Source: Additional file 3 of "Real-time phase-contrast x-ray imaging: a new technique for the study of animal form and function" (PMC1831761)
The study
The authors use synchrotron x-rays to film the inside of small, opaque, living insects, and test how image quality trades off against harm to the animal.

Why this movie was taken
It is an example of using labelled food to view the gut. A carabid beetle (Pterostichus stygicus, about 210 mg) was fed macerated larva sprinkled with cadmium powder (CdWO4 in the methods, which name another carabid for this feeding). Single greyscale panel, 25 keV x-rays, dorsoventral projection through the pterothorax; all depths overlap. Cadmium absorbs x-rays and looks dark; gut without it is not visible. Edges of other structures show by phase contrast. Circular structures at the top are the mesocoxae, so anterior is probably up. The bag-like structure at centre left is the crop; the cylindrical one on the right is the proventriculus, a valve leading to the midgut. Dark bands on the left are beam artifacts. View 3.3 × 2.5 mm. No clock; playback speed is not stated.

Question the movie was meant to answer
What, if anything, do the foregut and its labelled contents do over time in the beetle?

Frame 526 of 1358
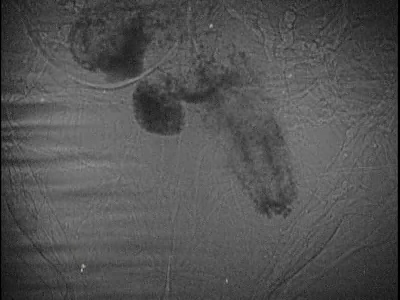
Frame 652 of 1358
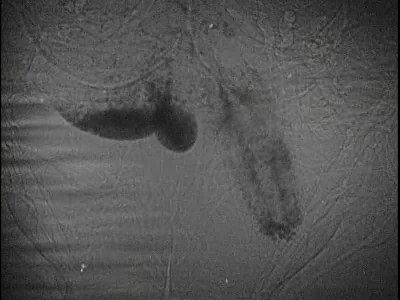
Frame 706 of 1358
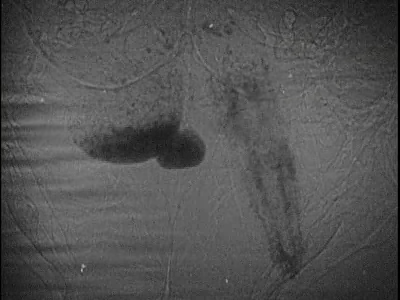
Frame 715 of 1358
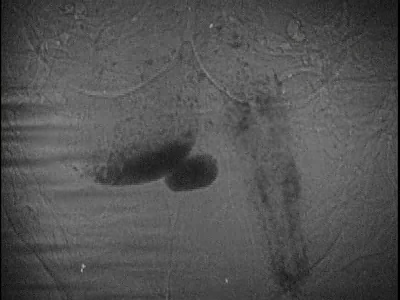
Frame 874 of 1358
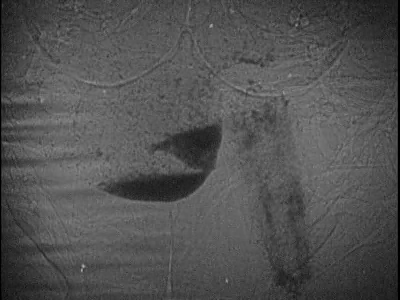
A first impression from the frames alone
A second crop compartment may keep its identity through the whole sequence, filling, emptying and refilling on its own. Seen: a separate food body recurs beside the main pool on the proventricular side. It is a dense oval bag (526-706), a bag that rises and clears (775-814), a wedge with a sloping underside (853-892), a separate bowl-like layer with a clear gap (961), a pale grainy bag after the second stroke (1047-1111), and a knob above a waist (1279-1357). The earlier notes explain these mostly as temporary constrictions. Recurrence in one place suggests a lasting lobe, fold or septum. The wedge's sloping underside over clearer fluid is hard to explain as one freely settled pool. In the second stroke this part narrows into the headward trunk before the posterior layer does (964-969), so it probably opens more directly toward the oesophagus. Inference: the crop may have a storage part and an antechamber that exchange food. All depths overlap, so two lobes lying at different dorsoventral depths would look the same.

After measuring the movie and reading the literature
Beetle crop food repeatedly splits beside the gut valve
In one live beetle, labelled food in the crop splits into a main pool and a smaller body on the side of the valve leading to the midgut, after each of two headward squeezes, but the waist between them fades and shifts, so moving wall folds explain it better than a lasting second chamber.

The decisive test for a second chamber, a side view or tomography of a fed crop, cannot be run here. The nearest test that can be run, whether the cleft keeps its place, came out mostly against a fixed partition.

What is seen is clear. After 2 of 2 headward strokes in this one beetle, a smaller body of labelled food lies beside the main pool on the side facing the proventriculus. A notch of at least 5 px marks the outline in 73 of 81 sampled frames at 571-811, but in only 2 of 27 at 814-892. At 934-961 the bodies are detached in 10 of 10 frames, with a smooth wall arc visible past them from 943. Late in the film the notch is shallow: 23 of 33 frames at 3 px, none at 5 px. At 1153-1258 it is at least 5 px in 1 of 36.

The notch also moves. Its distance from the label's right edge falls from 48 px at 571-625 to 14 px at 1261-1357. Waists form elsewhere too, with several joined lobes at 442-499 and extra notches at 178 and 790-796. The label edge is only a stand-in for the wall, so the test is imperfect.

Some evidence points the other way. The junction stays within a 24 px band of x at 721-916, and a late notch returns near it. A ledge of label lies on the same side in 10 of 10 frames before either stroke.

The smaller body holds about 0.42 of the label at 601, 0.31-0.34 at 670-724, 0.42 at 781 and 0.41-0.45 at 841-961. After the second stroke this is 0.11 falling to 0.08, then about 0.30. The dip at 670-724 survives changes of cut and threshold, although the waist is broad there. So the bag, wedge and bowl are probably one body of food being reshaped, with some exchange possible; one large loss and one partial refill are supported.

Two of the first reader's arguments fail or weaken. The smaller body does not lead the second stroke: it moves 20 px while the main pool moves 19. The sloping underside is weak proof of a shelf, because the food surfaces themselves tilt and are not parallel.

My reading is one sac with changeable infolding, most often near the proventricular inlet. The cause is untested. Overlap of two lobes in depth remains open. The source paper draws one sac and reports squeezing; its Fig. 1j and 1l show the ledge and bag unnamed. Regional contraction of a fly crop and inward folding of a beetle foregut are known. Neither other movie shows a crop.

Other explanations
1. Lasting septum or lobe with its own exchange (about 15%). For: same side, ledge before the strokes, loss then partial refill (0.42 to 0.08-0.11 to 0.30). Against: notch position shifts, outer notch disappears, waists form elsewhere, no lead in the stroke. The decisive tests (lateral or stereo view, tomography of a fed crop) cannot be run here.
2. Parts of one folded sac at different dorsoventral depths, overlapping in projection (about 15%). For: 10 of 10 frames at 934-961 show two detached bodies, with a smooth outer arc visible at 943-961. Against: the outline itself pinches in 73 of 81 frames at 571-811.
3. Stiff cohesive food sticking to the wall, no fold (about 5%). For: food surfaces tilt up to 17 degrees in quiet frames and are not parallel between bodies (+1 against -9 to -13 degrees at 949-955), so the sloping underside is weak proof of a shelf. Against: food rearranges within about 15 frames at 802-820.
4. Image artefact: rejected; no frozen pairs among sampled frames and no sign of a splice, combing only in fast frames, bodies far larger than noise.

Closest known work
Nearest: PMC1831761 (opened; source). Same movie; reports squeezing of the crop. New here: the second body after both strokes, its label share, and the shifting notch.
PMC3841069 (opened, passages): blowfly crop with a duct and lobes, several pumps and sphincters. Same: regional contraction of a crop. Differs: fly, diverticulated crop, opened abdomen, no tracking of food bodies.
PMC13590421 (opened, passages): micro-CT of a bark beetle gut; the foregut epithelium folds inward when empty and flattens when filled. Same: changeable infolding of a beetle foregut. Differs: different suborder, static, no food bodies.
Older carabid crop work was not found in the searches and is only a lead from memory.

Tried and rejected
The automatic split was unreliable at 631-715, 1021, 1051 and after about 1276, so hand-placed cut lines were used and varied by 4 px and over four thresholds. The 670-724 dip, which I first put down to cut placement, survives that test. Underside slopes at 817-935 have residuals of 7-13 px and are only qualitative. Curvature tracking of the notch before 1153 latched onto another point, so continuity from the pale bag to the late knob rests on eye. The stroke-order claim was tested and rejected. Matching Fig. 1 time intervals to frames by eye gave inconsistent rates.

